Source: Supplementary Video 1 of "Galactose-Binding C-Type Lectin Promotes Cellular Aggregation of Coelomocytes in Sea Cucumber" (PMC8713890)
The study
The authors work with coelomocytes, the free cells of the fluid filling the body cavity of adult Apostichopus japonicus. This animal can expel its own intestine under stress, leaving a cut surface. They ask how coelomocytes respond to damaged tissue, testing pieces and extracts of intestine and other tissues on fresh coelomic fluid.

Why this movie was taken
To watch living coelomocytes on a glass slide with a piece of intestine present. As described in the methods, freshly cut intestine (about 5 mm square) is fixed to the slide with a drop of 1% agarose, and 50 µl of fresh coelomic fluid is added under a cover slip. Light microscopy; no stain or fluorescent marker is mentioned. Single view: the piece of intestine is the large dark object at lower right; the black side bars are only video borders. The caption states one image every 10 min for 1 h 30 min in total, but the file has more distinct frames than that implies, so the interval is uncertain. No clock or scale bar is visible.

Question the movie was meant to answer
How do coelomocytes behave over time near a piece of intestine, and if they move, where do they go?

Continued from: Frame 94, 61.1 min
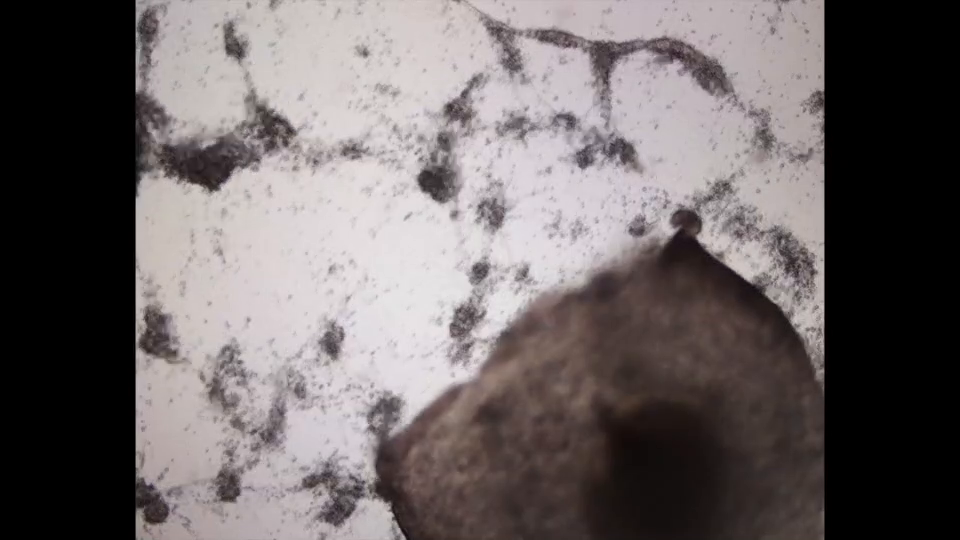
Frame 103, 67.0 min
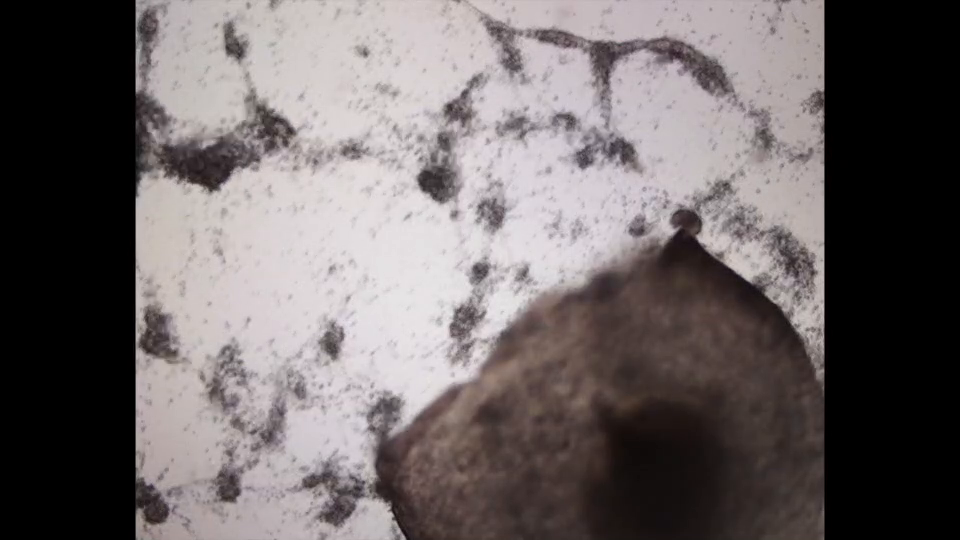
The coelomocytes show no visible change over this interval. The large distant aggregate, the rounded mass in the open fluid, the distant cords and the clusters beside the intestine all hold their shape and place, and the gut keeps its outline. With even loose cells motionless, this is most likely another held time-lapse image, so it shows neither that contraction has ended nor that tension has balanced.

The image stays as soft as at the last step, so single cells remain faint between the clusters and their apparent loss still cannot be read as cells joining aggregates. The cluster at the gut's blunt corner remains partly compacted, with small pale gaps among its cells.

That cluster still meets the corner, but contact alone cannot distinguish adhesion to damaged tissue from simply lying against it. The rest of the cut edge facing the open fluid has gained no continuous cell layer.

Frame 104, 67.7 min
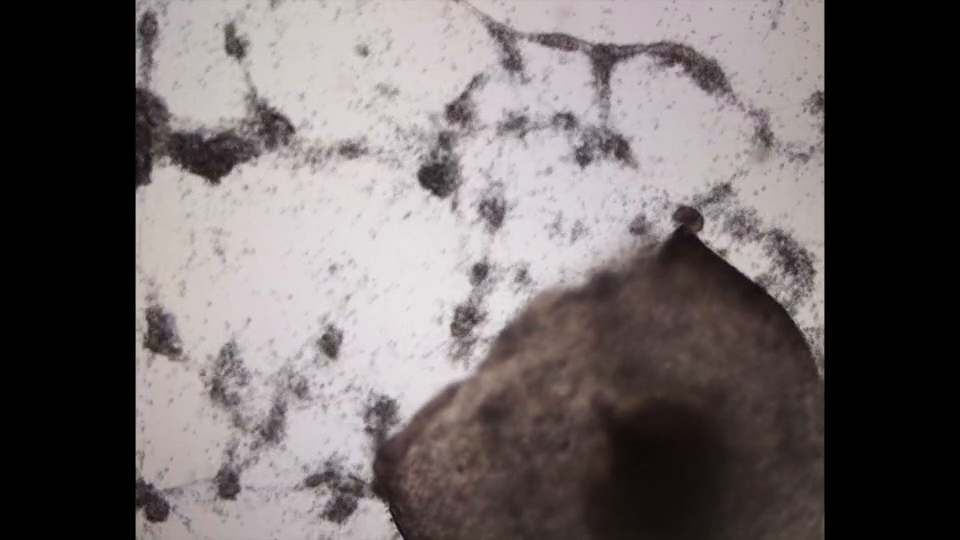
The coelomocyte aggregates have contracted another step, and a second dense mass is being drawn into view beside the large distant aggregate. That mass, at the edge of the view, has advanced inward while the main body has pulled its outer end in and its tip up again, so both have moved the same way, with a looser band of cells still between them. Linked cells pulling on one another, probably through actomyosin in phagocytes, would shift both masses together in this way. The band looks thinner in places, but the masses are not clearly moving apart. Single cells in the fluid below barely moved, so flow remains unlikely.

Beside the intestine, the gut's blunt corner has shifted slightly outward, and the cluster resting on it appears to have moved the same way. Moving together hints that these cells are stuck to the tissue, though the shift is small and the tissue may simply have pushed them. The flank beyond the projection has also edged farther outward, so the gut itself is spreading slowly. Elsewhere the open cut edge still lacks a continuous cell layer, so local compaction, not recruitment, remains best supported.

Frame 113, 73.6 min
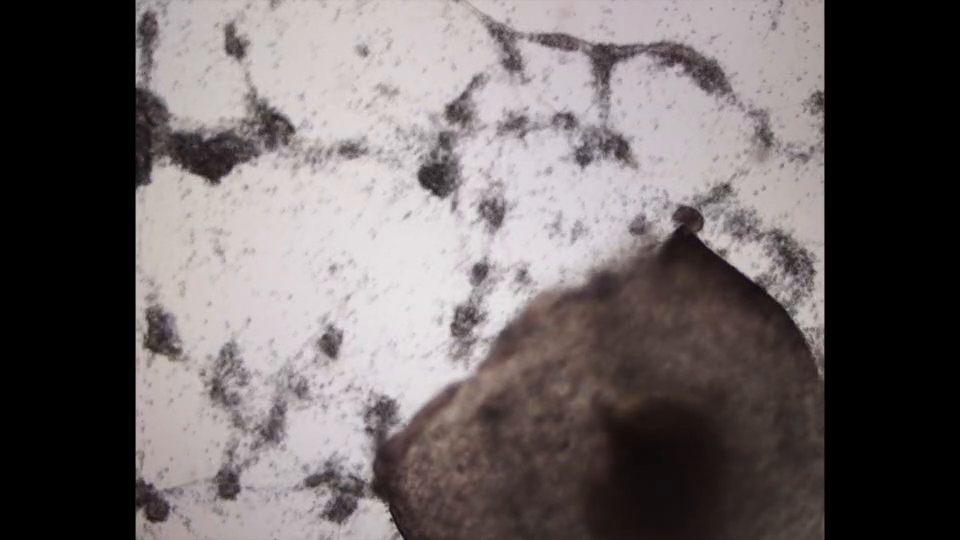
The coelomocytes show no visible change over this interval. The large distant aggregate and the dense mass beside it keep the same looser band of cells between them, and the rounded mass in the open fluid, the taut distant cords and the cluster on the gut's blunt corner all hold their shape and place. Because the loose single cells are motionless too, this is most likely another held time-lapse image, so it cannot show whether that band will draw the two masses together or give way.

The intestine also keeps its outline, so the hint that the corner cluster is stuck to the tissue remains untested: another movement of that corner, with or without its cells, would be needed. The loose clusters facing the cut edge have neither reached it nor spread along it, leaving local adhesion and contraction better supported than recruitment.

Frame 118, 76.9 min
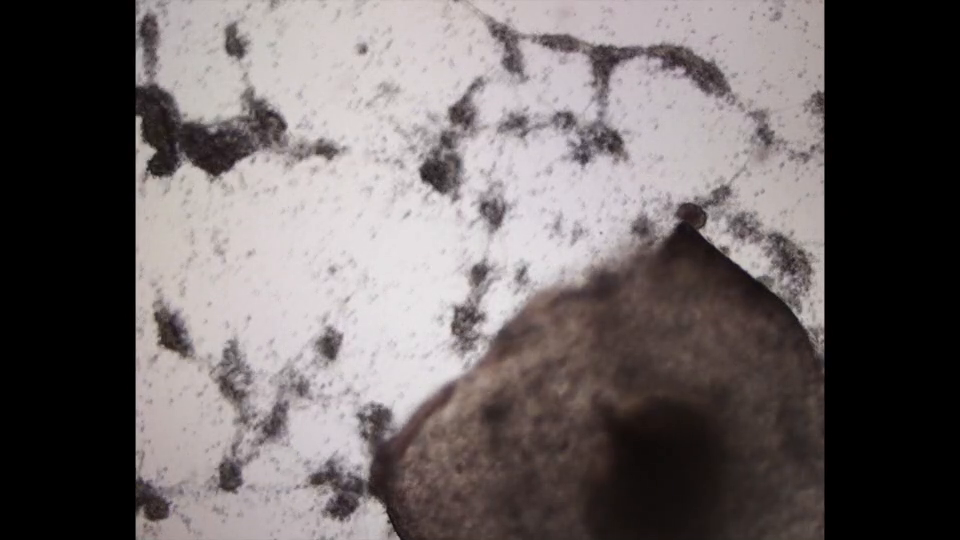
The coelomocyte aggregates take another contractile step, and the large distant aggregate is pulling its neighbours into one mass. The dense mass at the edge of the view has moved further inward until it abuts the main body. On the aggregate's gutward side, the clump at the end of the trailing cord has been reeled in toward the main body, shortening the cord. Cells linked from both sides thus converge on one mass, probably through actomyosin contraction in phagocytes, while single cells below barely moved.

Two outlying clusters far from the gut's blunt corner have narrowed and shifted slightly gutward, but also toward neighbouring clusters, so this cannot separate attraction from mutual pulling.

The blunt corner has moved slightly outward again, and its cluster moved with it. This repeat strengthens the hint of attachment, though pushing by the tissue remains possible. Beyond the projection the gap between the gut and the loose row of clumps has also narrowed, mostly because the tissue flank advanced rather than because the row moved. The open cut edge still lacks a continuous cell layer.

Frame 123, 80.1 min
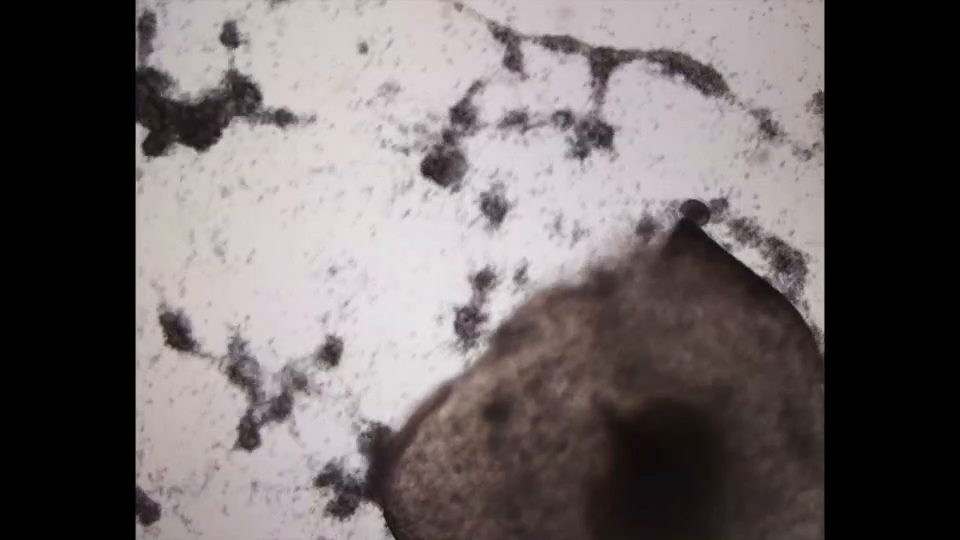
The coelomocyte network keeps contracting, and some of its links now seem to be giving way. In one step after stillness, the large distant aggregate fused its abutting masses into one body and moved farther from the intestine, reeling its trailing clump along while single cells below barely moved. Among the clusters outlying from the gut's blunt corner, the lowest clump was drawn up into its neighbours, making one branched network. This convergence suggests that their earlier gutward shift was mutual pulling.

Near the gut's projection, a thin strand between two clumps is no longer visible. One clump now lies against the projection, while the other has moved slightly away, as if a taut link had snapped and recoiled, though the break itself was not captured.

The loose row beyond the projection shifted gutward by nearly a cell's width while the tissue flank advanced toward it by a similar amount, so both closed the gap. This is the row's largest gutward step since it compacted, and fits either pulling on the tissue or short-range attraction. At the blunt corner, the cells above it have compacted down against the tissue, which modestly strengthens the case for local attachment. The open cut edge still lacks a continuous cell layer, so long-range recruitment remains unsupported.

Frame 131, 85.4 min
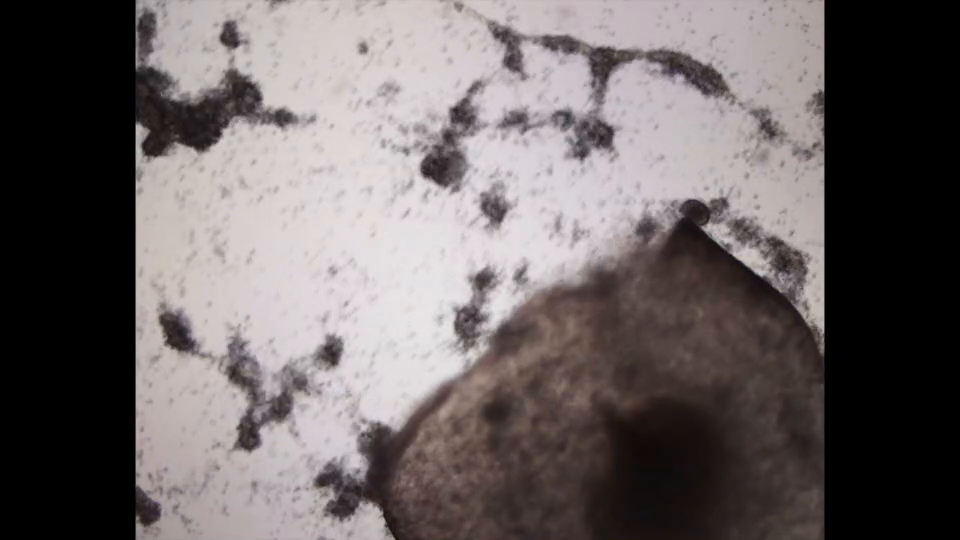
The coelomocytes show no visible change over this interval. The fused distant aggregate, the branched network outlying from the gut's blunt corner, the rounded mass in the open fluid and the taut distant cords all hold their shape and place, and the intestine keeps its outline. With even loose single cells motionless, this is most likely another held time-lapse image, so it shows neither that contraction has ended nor that the remaining links can bear the tension.

The two clumps near the gut's projection stay apart, but a held image cannot test my suggestion that a link between them snapped; the strand may simply have thinned or left focus. The cells on the blunt corner and projection remain in contact with tissue, while clusters facing the open cut edge have not spread along it. Local adhesion and contraction, with possible attachment where cells already touched the gut, therefore remain better supported than long-range recruitment.

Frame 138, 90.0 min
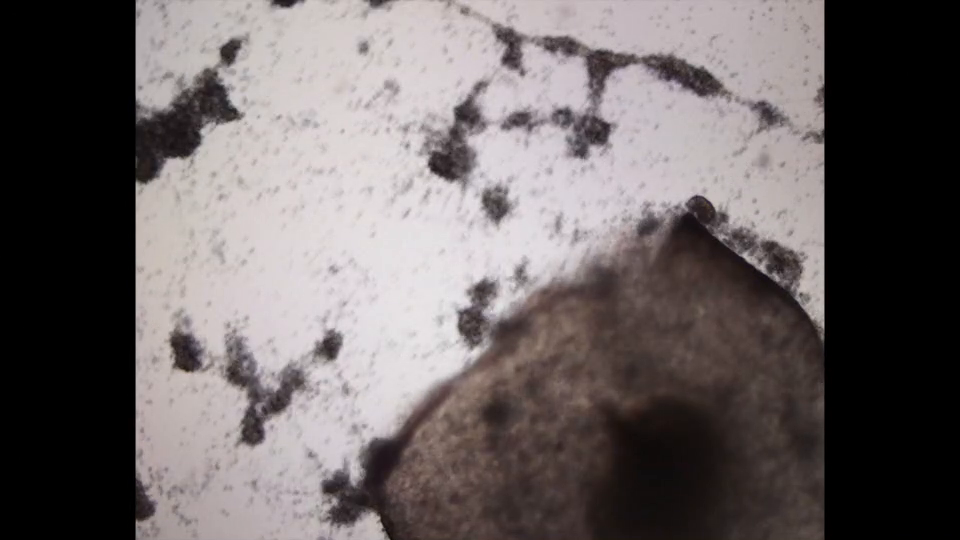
The coelomocytes make one more contractile step, and the clusters nearest the intestine end close against it, partly because the tissue has come to meet them. Beyond the gut's projection, the loose row of clumps has closed most of its gap with the tissue edge, but the flank advanced about twice as far as the row moved gutward. At the blunt corner, cells have flattened further onto the gut and their neighbours have been pulled in. Of the pair facing the open cut edge, one clump slid gutward, but toward its partner, while that edge also moved out. Adhesion to tissue followed by actomyosin shortening could explain the cells' share, with a short-range attractant possible; the gut's own relaxation or spreading, or cells pulling on it, could explain the rest.

Far away, the large aggregate has moved farther from the intestine, absorbing its trailing clump, while nearby single cells barely shifted. An outlying clump has slid gutward, but also toward its branched neighbours.

The movie therefore ends with widespread clotting-like compaction and probable attachment near damaged gut, but no clear long-range recruitment. Without a tissue-free control, the trigger remains uncertain.

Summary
Sea cucumber coelomocytes are free immune cells that, in echinoderms generally, stick together and seal injuries without a vertebrate-style fibrin clot. Here they started as single cells and small loose clusters throughout the fluid (0.0 min). By 7.2 min clusters had grown across the field, far from the gut as well as near it. Between 17.1 and 24.3 min they became dense clumps linked by cords, with barer fluid between. From 30.2 to 80.1 min the clumps compacted, cords tightened and neighbours were reeled together, while nearby single cells barely moved. This favours pulling between adherent cells over flow, probably by actomyosin in phagocytes. The large distant aggregate moved away from the intestine. Beside the gut's blunt corner, two groups joined (42.0 min) and compacted onto the tissue (61.1 to 90.0 min), and by 90.0 min a row beyond the projection had closed up to its edge. The gut itself spread slowly outward, most clearly from about 61 min. The movie holds only 15 distinct images, each shown for several frames, so the stillness between steps is not biological and true speeds are unknown.

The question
The movie answers partly. Coelomocytes clearly aggregate and contract, and most movement is toward neighbouring clusters (7.2, 24.3, 48.6 and 76.9 min). The large distant aggregate moves away from the gut, while some outlying clumps move gutward but also toward neighbours. Clusters close to the tissue do end against it, at the blunt corner and beyond the projection (80.1 and 90.0 min). Beyond the projection, however, roughly three fifths of the closing after 17.1 min came from the tissue edge advancing and two fifths from the row moving gutward, so local attachment, short-range attraction and tissue spreading are all possible. No continuous layer covers the open cut edge, and long-range recruitment is not shown. Another sea cucumber's coelomic fluid aggregates and compacts on a slide by phagocyte pseudopodia pulling (PMC12631484), so clotting alone need not be a response to gut. Without a tissue-free control here, and with individual cells untracked, the movie cannot say whether the intestine triggered the clotting or merely shared the slide with it.

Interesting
First, many single cells stay outside the contracting clumps to the end. In one patch of open fluid roughly three quarters of those countable at 17.1 min were still there at 57.8 min, after which the image is too soft to count. They may be a less adhesive cell type, or cells stuck to glass. I am confident that they remain, unsure why. Sorting or staining cell types and tracking each would test this.

Second, the cords behave like a tensile network: they straighten, reel in clumps and, near the projection at 80.1 min, one may have snapped. This could close wounds by drawing edges together. I am fairly confident of tension, less of its source. Laser-cutting cords to look for recoil, and inhibiting myosin or actin, would test it.

Third, the gut's margin moves outward as nearby clusters close on it, and the corner cells move with the tissue (67.7 and 76.9 min). Attached coelomocytes may be pulling the tissue, or the cut gut may simply be relaxing and meeting clusters that started near. Confidence is high in the movement and low in its cause. Gut without coelomocytes, and inert beads beside gut, under tracked cells would separate these.

